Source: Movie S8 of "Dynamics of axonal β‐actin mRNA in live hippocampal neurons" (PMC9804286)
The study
The authors film single β-actin mRNA particles in living hippocampal neurons cultured from newborn MCP × MBS mice, and ask how these mRNAs move and where they are found in axons, including relative to actin patches (axonal regions with a high density of filamentous actin).

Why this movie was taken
It is one of the two-colour recordings made to see mRNA and F-actin together in a live axon. Green is MCP-GFP, which binds MS2 stem loops in endogenous β-actin mRNA (up to 48 GFPs per mRNA). Red is mCherry-UtrCH, which binds F-actin; only a few neurons were transfected with it, so that single axons could be recognised by shape. All neurons in the culture come from the reporter mice, so green may also come from untransfected neighbours. HILO microscopy with two cameras; single merged panel, a narrow strip. One image every 5 s; the printed clock, read as min:s, runs from 00:00 to 10:45. No scale bar is visible and the direction of the cell body is not marked.

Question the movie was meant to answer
How do β-actin mRNA particles and the F-actin signal in the axon behave over time, relative to each other?

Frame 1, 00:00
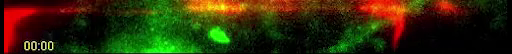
This axon depends on transport for its β-actin mRNA: the transcripts are made in the nucleus and packaged with proteins. In neurons generally, motors carry such particles along microtubules, with pauses and diffusive stretches, and local translation can supply new actin far from the soma. Actin patches are candidate stopping places, because dense filaments could tether or obstruct a particle and would also use its product. The recording asks whether particles enter, pass or linger at such sites, and whether the filaments themselves remodel meanwhile.

At the start, F-actin is unevenly distributed along the axon. UtrCH is faint along a thin stretch of shaft but concentrated in several regions, including one with a tapering side projection, probably a filopodium or nascent branch. The intense signal at one end could be another actin-rich part of the same neuron or a crossing process.

MCP-GFP is mostly a diffuse haze beside the axon, probably largely from untransfected neighbours and unbound coat protein. It overlaps UtrCH in one actin-rich stretch, but that alone does not place mRNA inside the axon. The brightest compact GFP body lies off the shaft and looks large for a single mRNA; it may be a cluster, an aggregate or part of a neighbouring cell. No particle can yet be assigned confidently to this axon, and motion must be judged from later frames.

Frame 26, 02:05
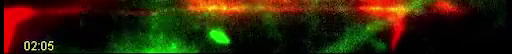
The axon's actin-rich regions hold their positions over these two minutes. UtrCH stays concentrated in the same stretches, and the side projection keeps its length with only a slight change in outline. Filaments can still turn over inside such a region if assembly balances loss, which UtrCH intensity cannot show. An exploring filopodium would often extend or retract in this time, so a more stable nascent branch is now somewhat likelier.

MCP-GFP overlap sharpens into a narrow line along the shaft in two separate actin-rich regions, strongest near the projection's base around 01:45. Near-simultaneous sharpening at both sites could reflect a focus change, so it does not show mRNA arriving. Two compact spots are better candidates. One sits just inside the far border of the long actin-rich stretch in most images from 00:45 to 01:05 and 01:25 to 01:45, nearly fixed, as an mRNA held among dense filaments would be. A fainter one on the tapered edge of the intense terminal region shifts slowly deeper into that region between 00:30 and 01:10. Either could instead be coat protein or a neighbour's particle.

The large GFP body stays put, behaving like an anchored aggregate or neighbouring structure. The surrounding haze rises and falls between images, so its level does not report mRNA loss.

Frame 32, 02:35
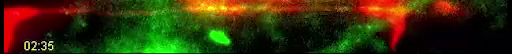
The axon's actin architecture stays essentially unchanged for another 30 seconds. UtrCH holds the same dense stretches, and the side projection neither extends nor retracts, which continues to fit a stabilised branch better than an exploring filopodium.

A faint compact MCP-GFP spot lies on the tapered, actin-lined edge of the intense terminal region. It stays at nearly the same place from 02:10 to 02:20 and is still there at 02:35, with only a slight net shift away from that region. If it is a β-actin mRNA, it is pausing or confined beside dense actin and shows no directed run. It is faint, however, and its place in this axon rather than a crossing process is not certain.

The GFP line at the branch base persists and brightens briefly to a compact point within it at 02:20, then nearer its edge facing the rest of the shaft at 02:30. That could be an mRNA moving toward the edge of the dense actin, but such a short brightening of an existing line is weak evidence.

The neighbouring GFP haze is slightly brighter after 02:05, and the large GFP body remains anchored.

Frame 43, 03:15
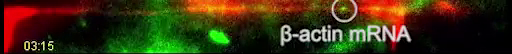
A β-actin mRNA particle can now be placed in this axon. The authors' circle marks a compact MCP-GFP spot on the shaft at 03:15, in the UtrCH-poor gap just short of the actin-rich region with the side branch.

The particle probably reached this site by reversing. A spot lies at the near edge of the branch-base actin at 02:40 and 02:45, and one lies well back in the gap at 02:50 and farther still from the branch at 02:55. It is then nearer the branch at 03:00, 03:05 and 03:15. If these are one mRNA, it left the actin edge, ran away from the branch and came back within 30 seconds. The return, one way for about 20 seconds, fits a short motor-driven run, and the change of direction fits the bidirectional transport known for β-actin mRNA in other axons (PMC6139529). Biased diffusion, or two particles coming into focus in turn, remain possible, especially for the long step between 02:45 and 02:50. Which way the soma lies is unknown.

The actin did not visibly reorganise meanwhile: UtrCH keeps the same dense regions, and the branch looks unchanged up to 03:10. Contact with the edge at 02:45 was brief, so stable holding there is not shown.

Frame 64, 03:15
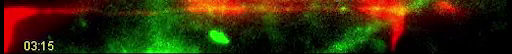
No biological time passes here: the clock stays at 03:15 and the same image is held for annotation, so the mRNA's stillness is not a pause and the steady actin says nothing about filament stability.

With the label gone, the held image gives a clearer view of this one moment. The β-actin mRNA particle is a small, compact MCP-GFP spot in line with the shaft, much smaller than the anchored GFP body nearby, as expected for one or a few transcripts. It lies in the UtrCH-poor gap, a short distance from the dense actin at the branch base and outside it. The side branch, free of the label, has its full tapering outline. A diffuse GFP band slants up toward its base, probably a neighbour's process, which could contribute to the GFP overlap there. Whether the mRNA enters, stops or turns back remains open.

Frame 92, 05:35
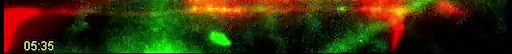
The β-actin mRNA shuttles between the UtrCH-poor gap and the near edge of the branch-base actin. The MCP-GFP spot is still at the circled site at 03:20, then a bright point sits at the actin edge at 03:35–03:40, 04:00 and 04:20. From there it moves steadily away from the branch through 04:35 and 04:40 to 04:50. By 05:00 a spot is again near the circled site, swings away from the branch at 05:10–05:15 and is back at 05:20–05:35.

If these are one mRNA, it reaches the dense actin several times and leaves again, which fits bidirectional motor transport or diffusion better than a single directed run. A second mRNA could take over between sightings, since identity is lost in the gaps.

Two other candidates appear. A compact spot lies at the far border of the long actin-rich stretch in several images from 03:55 to 04:45 and shifts slowly inward, as a lingering mRNA might. Another lies on the thin shaft at 03:45–03:50, possibly heading to the terminal taper by 03:55.

The dense actin and side branch keep their places and outline, so this traffic does not accompany visible filament remodelling.

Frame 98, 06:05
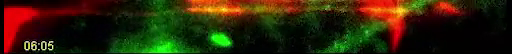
The β-actin mRNA in the UtrCH-poor gap behaves more like a back-and-forth particle than one on a steady run. The MCP-GFP spot is nearer the branch at 05:40 and faintly nearer still at 05:45, then back near its 05:35 position at 05:50 and 05:55. At 06:00 a bright point sits at the near edge of the branch-base actin, as around 04:00, and by 06:05 it is gone, with a compact speck well back in the gap.

If these sightings are one mRNA, it reached the actin edge and left within about 5 seconds, arguing against stable capture. The dense filaments might turn it back, but short motor reversals or diffusion would look similar, and focus loss or a second particle could also explain the 06:05 position.

A second faint speck lingers near the tip of the terminal taper from 05:40 to 06:00, farther out along the shaft than the one seen around 02:10. A third, just inside the far border of the long actin-rich stretch, is visible at intervals up to 06:00. Both would fit slow or paused mRNA, if they are mRNA.

The actin regions and side branch keep their places; UtrCH dims everywhere at once at 05:55, so that is a focus or display change rather than filament loss.

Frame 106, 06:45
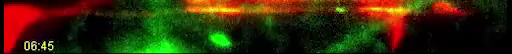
The β-actin mRNA pauses in the UtrCH-poor gap, short of the branch-base actin, and then stirs. A compact MCP-GFP spot holds one position from 06:10 to 06:20 and fades there at 06:25. After an unclear view at 06:30, a spot lies nearer the branch at 06:35, farther back in the gap at 06:40, and bright and slightly elongated near the pause site at 06:45. If this is one mRNA, it dwelt for about 15 seconds and then made short excursions either way; a second particle is also possible. A weak fixed GFP signal marks the same place even when no bright spot is there, so a neighbour's process could add to it. Repeated sightings outside the densest actin suggest that a patch is not needed to hold the mRNA, and microtubule-associated stalling or local crowding could do so.

The GFP–UtrCH line at the branch base persists whether or not the spot is visible, so the line itself does not report this mRNA.

The branch keeps its length. The intense terminal region broadens by about a third by 06:45, possibly by actin growth or movement. UtrCH also steps up at the branch and beyond it at 06:40, so focus probably contributes.

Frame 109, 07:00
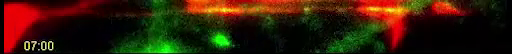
The β-actin mRNA probably leaves its pause site and travels back across the UtrCH-poor gap, away from the branch. The MCP-GFP spot, bright at 06:45, is fainter and slightly farther from the branch at 06:50, cannot be placed at 06:55, and a faint speck appears at 07:00 beside the near end of the long actin-rich stretch. If these are one mRNA, it covered much of the gap in 15 seconds in one direction. That fits a motor-driven run on microtubules after a stall, though diffusion or a second particle remains possible because the middle sighting is missing. It favours pauses broken by runs in either direction over tight confinement.

The mRNA now lies near the border of another dense actin region; whether it stops there or enters is open. UtrCH keeps its pattern along this part of the shaft and the branch its outline, so departure needed no visible actin remodelling nearby. The terminal region goes on broadening slowly, far from the mRNA.

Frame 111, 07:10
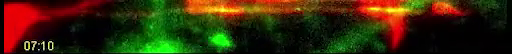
The β-actin mRNA moves back and forth at the border of the long actin-rich stretch, with a net shift toward the dense filaments. The faint MCP-GFP speck seen at 07:00 is followed at 07:05 by a brighter, compact spot slightly nearer the branch, and at 07:10 by a fainter one just inside the end of the actin-rich stretch. If these are one mRNA, it reversed within about 5 seconds and then crossed roughly a third of the gap in the next 5.

The return leg is longer than the outward one, which could be a short motor run after a reversal, but two steps of opposite sign also suit diffusion. My 07:00 reading of one directed run away from the branch is therefore weaker. The mRNA now overlaps UtrCH at the edge, so the dense actin does not obviously exclude it; one sighting cannot show capture, and the spot could lie above or below the filaments.

The actin regions and the branch keep their form, so again no visible remodelling accompanies the movement.

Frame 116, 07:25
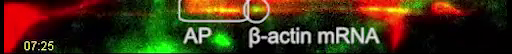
The β-actin mRNA travels away from the side branch and reaches the border of an actin patch (AP), which the authors now outline. The MCP-GFP spot shifts the same way at 07:15, 07:20 and 07:25, with the last step two to three times longer than either earlier one. Three steps in one direction fit a motor-driven run on microtubules better than free diffusion, though so few steps cannot settle it. A fainter GFP signal already lay near the final site, so the brighter, slightly elongated spot at 07:25 could include a second mRNA or simply better focus.

The outlined patch covers only the far, densest part of the long actin-rich stretch, so my 07:10 note placed the mRNA at a patch edge too early: it was in moderate UtrCH signal and has since crossed it. That actin evidently did not block it. UtrCH and the branch keep their form. Entry or capture is not yet shown, since the clock holds at 07:25 for the annotation.

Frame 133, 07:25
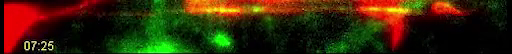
No biological time passes: the clock holds at 07:25 and the same image is repeated for annotation, so the β-actin mRNA's stillness is not a pause at the patch, and the unchanged UtrCH says nothing about filament turnover.

With the outline gone, the relation at this one moment is clearer. The compact MCP-GFP spot sits just short of the densest actin, separated from the narrow line of GFP–UtrCH overlap inside the patch by a short stretch where GFP is weaker. The mRNA is therefore beside the patch rather than clearly within it, and still in moderate UtrCH signal.

The overlap line could contain mRNAs already held in the patch, but unbound coat protein in the axon, or out-of-focus neighbours, could also produce it. An mRNA that enters would be hard to distinguish there, so its disappearance alone would not prove capture. Whether it enters, stalls or turns back remains open.

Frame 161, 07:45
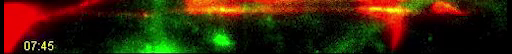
The β-actin mRNA passes through the actin patch and continues along the thin shaft. The crossing can be followed: the MCP-GFP spot beside the patch at 07:25 becomes a compact brightening on the GFP line inside the patch at 07:30, a spot at the patch's far end at 07:35, and the spots the authors circle beyond it at 07:40 and farther on at 07:45. Each 5-second step is nearly equal, about two-fifths of the patch's length, and all go the same way. If these are one mRNA, it crossed without slowing, as a motor-driven run on microtubules threading the dense filaments would. The two sightings inside the patch are fainter against the strong GFP there, so a swap of identity is not fully excluded, but the even spacing makes it unlikely.

The marked spot at 07:45 has strong UtrCH-channel signal as well as GFP. Some such signal has accompanied the spot since before the patch and moves with it from 07:40 to 07:45. It is therefore probably bleed-through or co-transported cargo rather than a fixed F-actin focus.

The patch and side branch keep their form, so passage needed no visible remodelling there. The distant terminal region broadens a little further.

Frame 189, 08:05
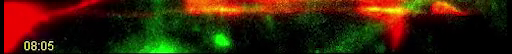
The β-actin mRNA keeps running along the thin, actin-poor shaft, away from the patch and toward the intense terminal region. The authors' marked spot makes two nearly equal steps the same way, from 07:45 to 07:50 and on to 07:55, at the pace it kept through the patch. Steady spacing fits processive motor transport on microtubules better than diffusion, and the spot's stretch along the shaft at 07:50 could be movement during the exposure.

The UtrCH-channel signal travels with the spot, and at 08:00 it makes one more equal step, onto the tapered extension of the terminal region, where GFP is too weak to confirm it. Moving autofluorescent cargo or GFP bleed-through could explain this companion signal. A faint GFP speck already lay near the 07:55 site, so part of that spot's brightness may not be the mRNA.

By 08:05 neither signal can be placed. The mRNA may have entered the terminal region, where strong UtrCH would hide it, but focus loss is equally possible. The patch and branch keep their places. The terminal region broadens by about 15% in these 20 seconds, without a sign that the mRNA caused it.

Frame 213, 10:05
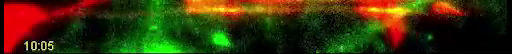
The axon shows no further run of β-actin mRNA over these two minutes. The particle last seen heading into the terminal region does not reappear as a moving spot in the actin-poor stretch, so it may have gone on, left focus or be hidden by strong UtrCH. One fixed candidate appears: a small MCP-GFP spot at the margin of the thin shaft near the terminal taper at 09:40, 09:50 and 09:55. It may be an mRNA pausing for some 15 seconds, or a particle in a neighbour crossing there. The GFP–UtrCH lines at the patch and branch base show no sustained brightening, giving no evidence of mRNA accumulating.

Off this axon, a compact MCP-GFP spot beyond the side branch is faint until about 08:35, clear from 08:40 and holds its place to 10:05. It may be an mRNA anchored in an untransfected neighbour's thin process, or coat protein stuck to the glass. Another spot appears at 10:05 in the GFP-rich band crossing the shaft, away from the UtrCH line, where weaker flickers occurred at 08:45 and 09:20. It may be mRNA in a neighbour.

The patch and branch keep their places, so this actin architecture outlasts the mRNA's visit by minutes.

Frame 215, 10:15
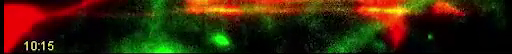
The axon carries no β-actin mRNA that can be placed on its shaft, and its dense actin regions and side branch keep their form through 10:15. The GFP–UtrCH lines in the patch and at the branch base persist without a discrete particle entering or leaving.

The spot seen at 10:05 in the GFP-rich band crossing the shaft is much fainter at 10:10 and cannot be placed at 10:15. A particle leaving the thin focal layer would fade this way, but so would chance clustering of unbound coat protein or noise in the bright band, so its reading as a neighbour's mRNA stays tentative. In contrast, the compact MCP-GFP spot beyond the side branch stays in place in all three views. Its persistence fits an anchored mRNA or stuck coat protein, and shows that small spots there remain detectable, so focus was not lost everywhere.

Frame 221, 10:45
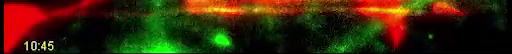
The axon changes little over the last 30 seconds. UtrCH keeps the same dense patch, branch-base region and tapering side branch through 10:45, and the terminal region, broader than at the start of the recording, also holds. No β-actin mRNA runs along the shaft. A compact MCP-GFP brightening appears only at 10:45, in moderate UtrCH beside the patch, close to where the mRNA lay at 07:25; a single final sighting cannot show whether it is another mRNA arriving. The only passage through the patch that this movie supports remains the run around 07:25–07:55. Lasting capture is not proven, though the compact spot near the patch's far border early on, and mRNAs hidden within the GFP–UtrCH lines, leave it possible.

In the GFP-rich band crossing the shaft, a faint MCP-GFP spot lies off the UtrCH line at the same place as the one at 10:05, from about 10:20 to 10:40, and is lost by 10:45. Its repetition makes an mRNA confined in a neighbour's process somewhat more plausible, but it barely exceeds the band's flicker. The compact spot beyond the side branch stays fixed throughout, still consistent with an anchored mRNA or stuck coat protein.

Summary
Neurons supply distant axon segments with β-actin mRNA by moving it, mostly along microtubules, and local translation can then provide new actin. In this axon, UtrCH marks dense F-actin regions separated by actin-poor shaft. A compact MCP-GFP spot, probably one β-actin mRNA, is circled at 03:15 in the gap before the branch base. From 02:40 to 06:45 spots shuttle between this gap and the near edge of the branch-base actin, with a pause at 06:10–06:20, though gaps in the sightings leave their identity uncertain. From about 07:10 the mRNA moves away from the branch. It reaches the outlined patch by 07:25, crosses it at 07:30–07:35, and runs along thin shaft until 07:55, probably reaching the terminal taper at 08:00. No later run is seen.

The patch and branch keep their positions throughout. The intense terminal region broadens from about 06:10 to 08:10 and gains an oblique extension, and the actin region beyond the branch gains a tapering tail. The terminal region then recedes partly but is still broader at 10:45.

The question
The movie answers it for one mRNA. β-actin mRNA alternates between pauses, reversals and directed runs, while the main patch stays in place. The sequence from 07:25 to 07:55 is the best evidence: the spot advances by nearly equal steps, about two-fifths of the patch's length every 5 s, before, inside and beyond the patch. Dense F-actin therefore did not noticeably slow this mRNA, and its passage needed no visible remodelling nearby. This fits retinal axons, where disrupting microtubules but not F-actin slows β-actin mRNA (PMC6139529). At the branch base, spots touch the actin edge repeatedly (02:45, 03:35, 04:00, 04:20, 06:00) and leave again.

Identity could still switch between images, and mRNAs hidden in the GFP–UtrCH lines cannot be excluded. One passage gives no general rule: the authors' caption to companion Movie S7 describes two mRNAs passing a patch and one anchoring to it.

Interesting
1. The actin-rich domains at both ends change shape between about 06:10 and 08:10 while the patch stays put. Growth of protrusions could explain this. But UtrCH drops everywhere at 05:55 and steps up in three separate regions at 06:40, so focus or display changes contribute; a crossing process is also possible. Confidence is moderate for the change and low for its cause. A membrane marker with z-stacks, with and without Arp2/3 or formin inhibition, would test it.

2. A compact GFP spot sits at the patch's far border at 00:45–01:45, and one there from 03:55 may creep inward until about 06:00, roughly twenty times slower than the 07:25–07:55 run. It could be an mRNA held in the patch, a GFP aggregate, or part of a neighbour's axon; the GFP–UtrCH lines raise the same question. Confidence is moderate for the spot and low for held mRNA. FISH after imaging, or MCP-GFP without MBS, would distinguish these.

3. A compact spot beyond the branch, absent at 07:00, is faintly visible from 07:45 and clear from 08:40 to 10:45 at one place. It could be an mRNA arriving and anchoring in a neighbour's process, or coat protein settling on the glass. Confidence is moderate for persistence and low for identity. FISH with a neurite marker, plus brief microtubule or actin disruption, would test anchoring.

